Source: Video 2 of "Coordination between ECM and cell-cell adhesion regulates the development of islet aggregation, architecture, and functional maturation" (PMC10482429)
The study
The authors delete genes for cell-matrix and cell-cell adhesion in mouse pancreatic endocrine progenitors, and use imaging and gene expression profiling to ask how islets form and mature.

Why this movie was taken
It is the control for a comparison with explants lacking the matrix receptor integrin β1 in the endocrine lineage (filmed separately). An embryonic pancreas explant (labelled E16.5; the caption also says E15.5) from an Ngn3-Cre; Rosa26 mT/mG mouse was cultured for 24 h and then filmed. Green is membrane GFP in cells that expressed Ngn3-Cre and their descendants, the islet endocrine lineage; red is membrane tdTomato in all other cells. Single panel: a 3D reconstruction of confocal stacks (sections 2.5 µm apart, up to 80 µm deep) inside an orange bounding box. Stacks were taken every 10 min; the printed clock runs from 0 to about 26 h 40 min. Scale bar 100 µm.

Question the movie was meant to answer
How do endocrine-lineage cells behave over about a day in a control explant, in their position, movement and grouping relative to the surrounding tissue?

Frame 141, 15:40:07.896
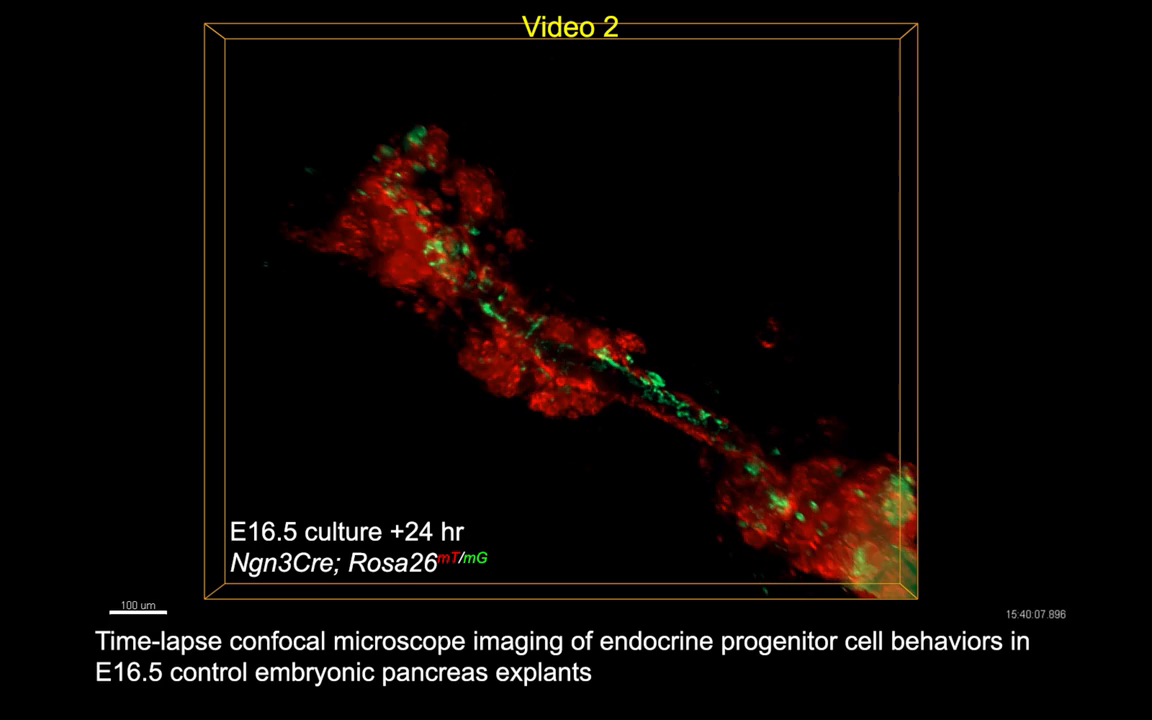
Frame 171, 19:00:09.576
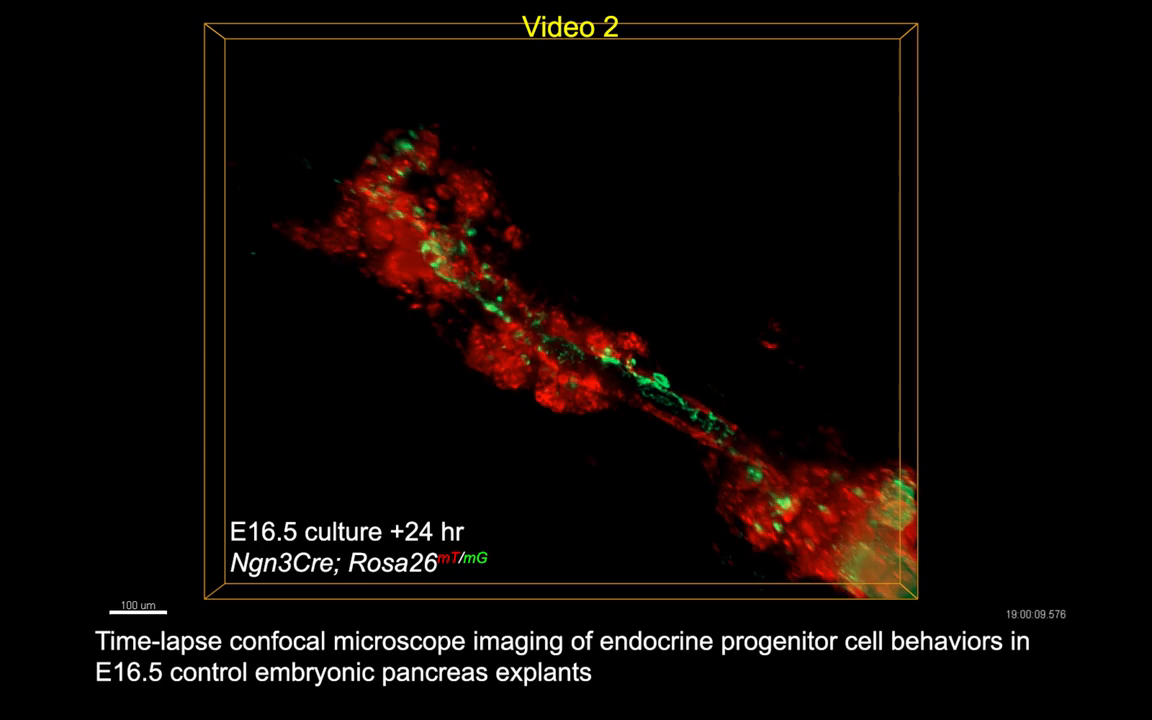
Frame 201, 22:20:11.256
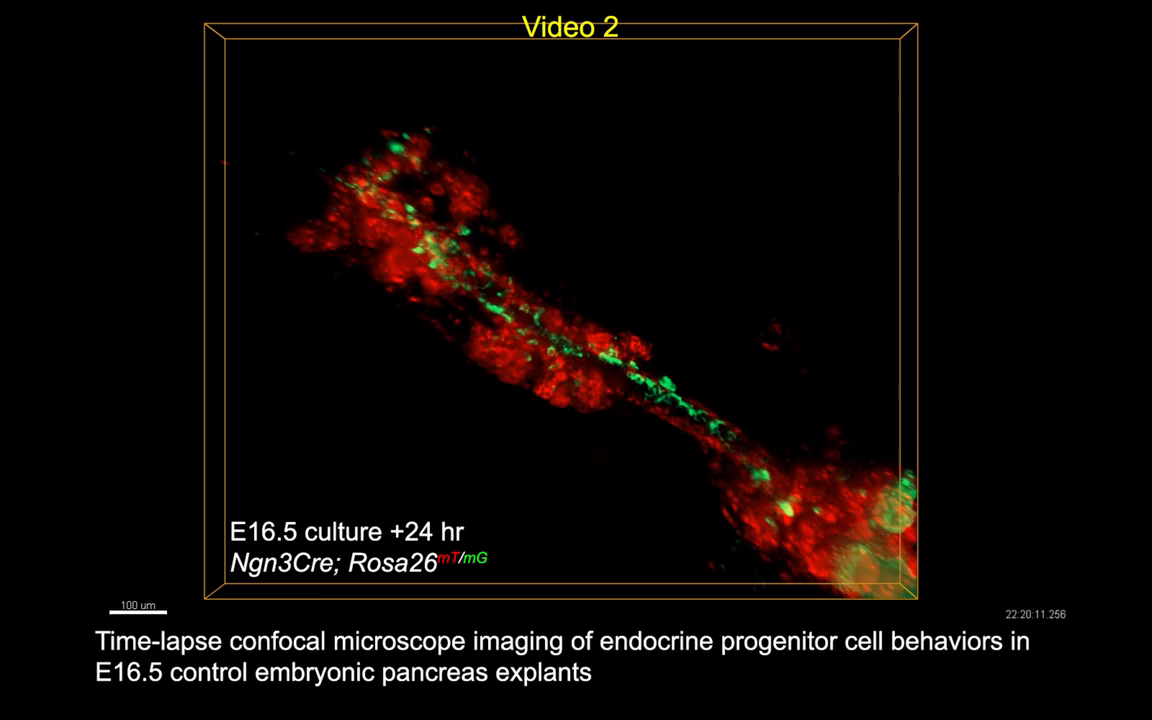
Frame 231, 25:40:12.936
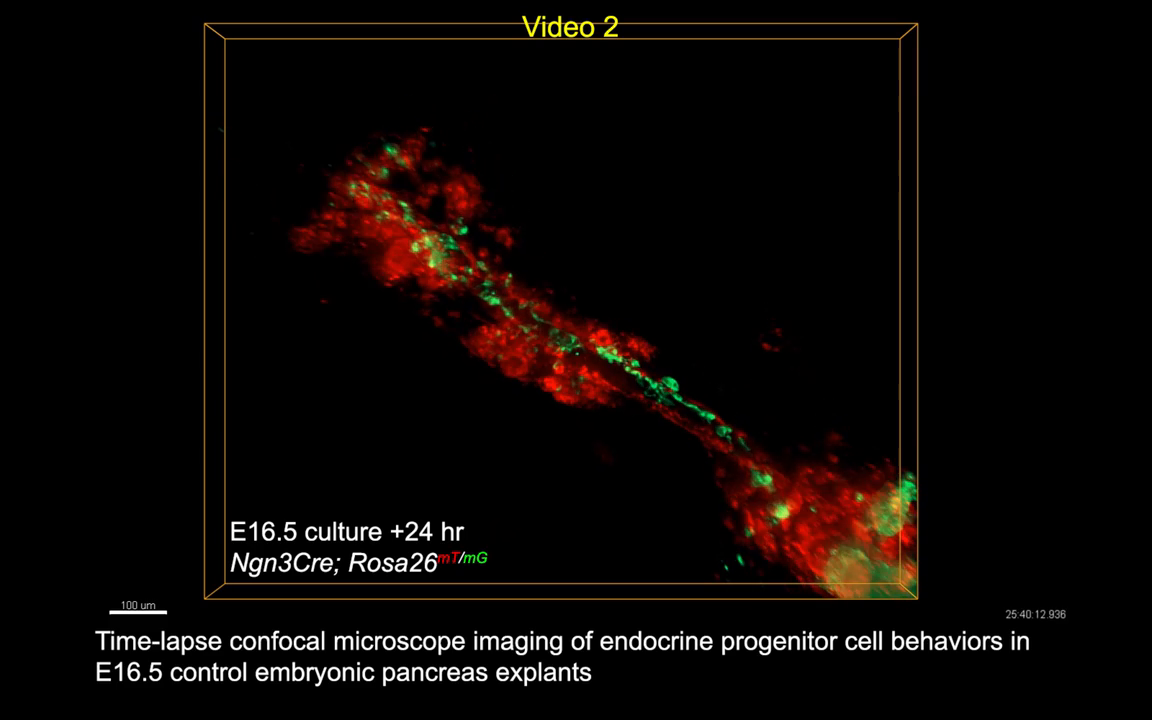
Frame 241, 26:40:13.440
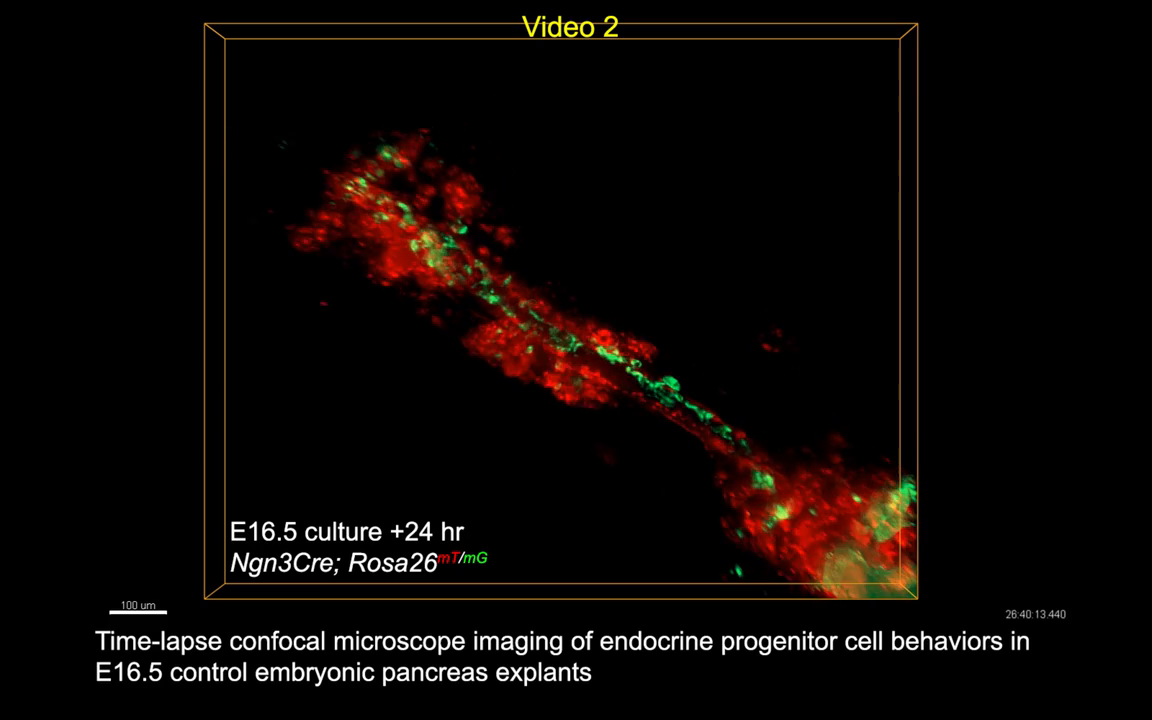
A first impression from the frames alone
Two large rounded GFP-rich masses appear and one later becomes irregular. Frames: hazy GFP signal at the edge resolves into one round mass, then a second beside it. By 22:20 both are distinct and far larger than any cluster on the bridge or upper lobe. After about 23:00 the lower one elongates and looks ragged, while its neighbour stays round. Inference: these may be islet-like aggregates in which many cells change together, either by compaction of a pre-existing diffuse population or by fusion of smaller groups. The surrounding tissue drifts inward from the edge and the signal overlaps tdTomato, so tissue entering the volume or rotating could explain much of it. If real, grouping is far more advanced at this end of the explant than along the track.

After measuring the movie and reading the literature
Large green edge masses were already there
Two large green patches at the cut edge of one cultured mouse pancreas were already present when filming began; one slides inward with its surrounding tissue, and the other widens no faster than green areas elsewhere in the explant, so the film does not show an islet being assembled there.

Late in gestation, mouse endocrine cells leave the pancreatic ducts and gather into islets. The first reader thought two such gatherings appear late in this control film. The decisive tests, raw sections, cell counts and hormone staining, cannot be run here, and there is one control explant.

In that explant both masses exist, but neither appears during filming: two of two sites are green and cut by the box edge in the first frame. At 22 h they are more than twice the size of any other cluster, so that part stands. The shape change is real but misassigned: the upper mass lengthens and turns ragged, while the lower stays round.

The lower mass is a smooth disc in green haze. Its red and green parts travel about 65-75 µm inward together. I infer tissue moving through a limited volume, with blurred or sliced signal. The interior recovers red texture near the end, so the blur is not constant, and a dying autofluorescent core is not excluded.

The upper mass shows cell-sized rings and widens from about 52 to 89 µm. I first attributed this to sideways drift. That failed: tracked patches show no net inflow across the edge, though the outline threefold enlarges. But growth here is not special. Green area rose in four of four regions, by 2.3 to 4.2 times, with this mass at 3.1; the largest upper-lobe cluster, far from any edge, grew more in proportion. A rise of green across the explant therefore covers it without any local event. Why green rises everywhere, whether GFP build-up, tissue shifting in depth, new endocrine cells or display, is untested. Red away from the lobe changed little. Local growth remains possible.

The green in the masses is not simply red spill-over, since its ratio to red is seven to ten times that of nearby lobe tissue.

The mutant film lacks paired rounded masses, but it too has a green group that reaches the box face and enlarges unevenly, so an enlarging group at an edge is not peculiar to this explant or to controls.

The paper says control cells aggregate outside the cords and crops this film to the bridge, omitting the masses; the other figures opened do not plot it. Aggregation into early islets is established. What is left as new is a description of two unmentioned masses in one explant, most likely pre-existing early aggregate and displaced tissue.

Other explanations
1. Real local growth, recruitment or compaction of the upper mass: about 20%. For: sideways inflow does not account for its gain. Against: its 3.1x is matched by 2.3-4.2x elsewhere, and mean green stays flat while area doubles to 13 h, unlike compaction of a fixed set of cells. Groups joining it were not followed.
2. Movement in depth, bringing more of the upper mass into the stack: about 30%, overlapping with the favoured account; not testable in a flat rendering.
3. Fusion of the two masses or of visible smaller groups: about 3%; the two stay separate in every frame viewed.
4. Red bleed-through as the main cause: under 5%. A rise in green display or detection over time is NOT excluded: green area rises everywhere, while red away from the lobe only goes 30 to 41 to 34.
5. Autofluorescence of a dying core, lower mass only: about 15%. For: smooth, orange interior. Against: cell-sized green spots at its rim; Video 3's thick lobe has almost no green (0.3-4.0), though display may differ.

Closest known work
Nearest opened: PMC10482429 (source), the same movie; states that control endocrine cells aggregate outside the cords and that immature islets form by aggregation. Left as new: only the description of two unmentioned masses at the edge of one explant.
PMC7541446 (opened): islets form by aggregation of several progenitors then limited fission; inferred from clones, not filmed.
PMC2770846 (opened): branching cords in late embryos, discrete spherical islets by P3, fission model. A rounded cluster at E16.5 plus about two days of culture would be somewhat early, but the stage label is uncertain and the view is cut.
PMC8920234 (opened): review; clusters fuse into strings along ducts, then split.
PMC2628879 (opened): islets normally form by fusion of initial clusters and move as intact clusters.
PMC5818004 (abstract only): live imaging of islet cell motility in zebrafish; different species.

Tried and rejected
Sideways drift as the cause of growth in the upper mass: rejected by patch tracking, which itself gives variable paths (green +6,-7 or +9,-6 px at 13.3 h; red +2,-8 or +7,-10), consistent only in showing no net inward inflow. Yet the mass's left rim moves inward from 886 to 856 px: outline spread without matching patch motion. Local growth out of step with the bridge: rejected by the region comparison. Dense optical flow: discarded, some seeds lay outside the box. A check returned no output. Block matching is unreliable for the upper rim (red +1,-9; green -5,+4). Lower-mass area is not used as growth because haze merges with it. Caption text at (345,532) and (424,561) among large objects in a check was ignored. Literature queries in checks found no closer mouse film.

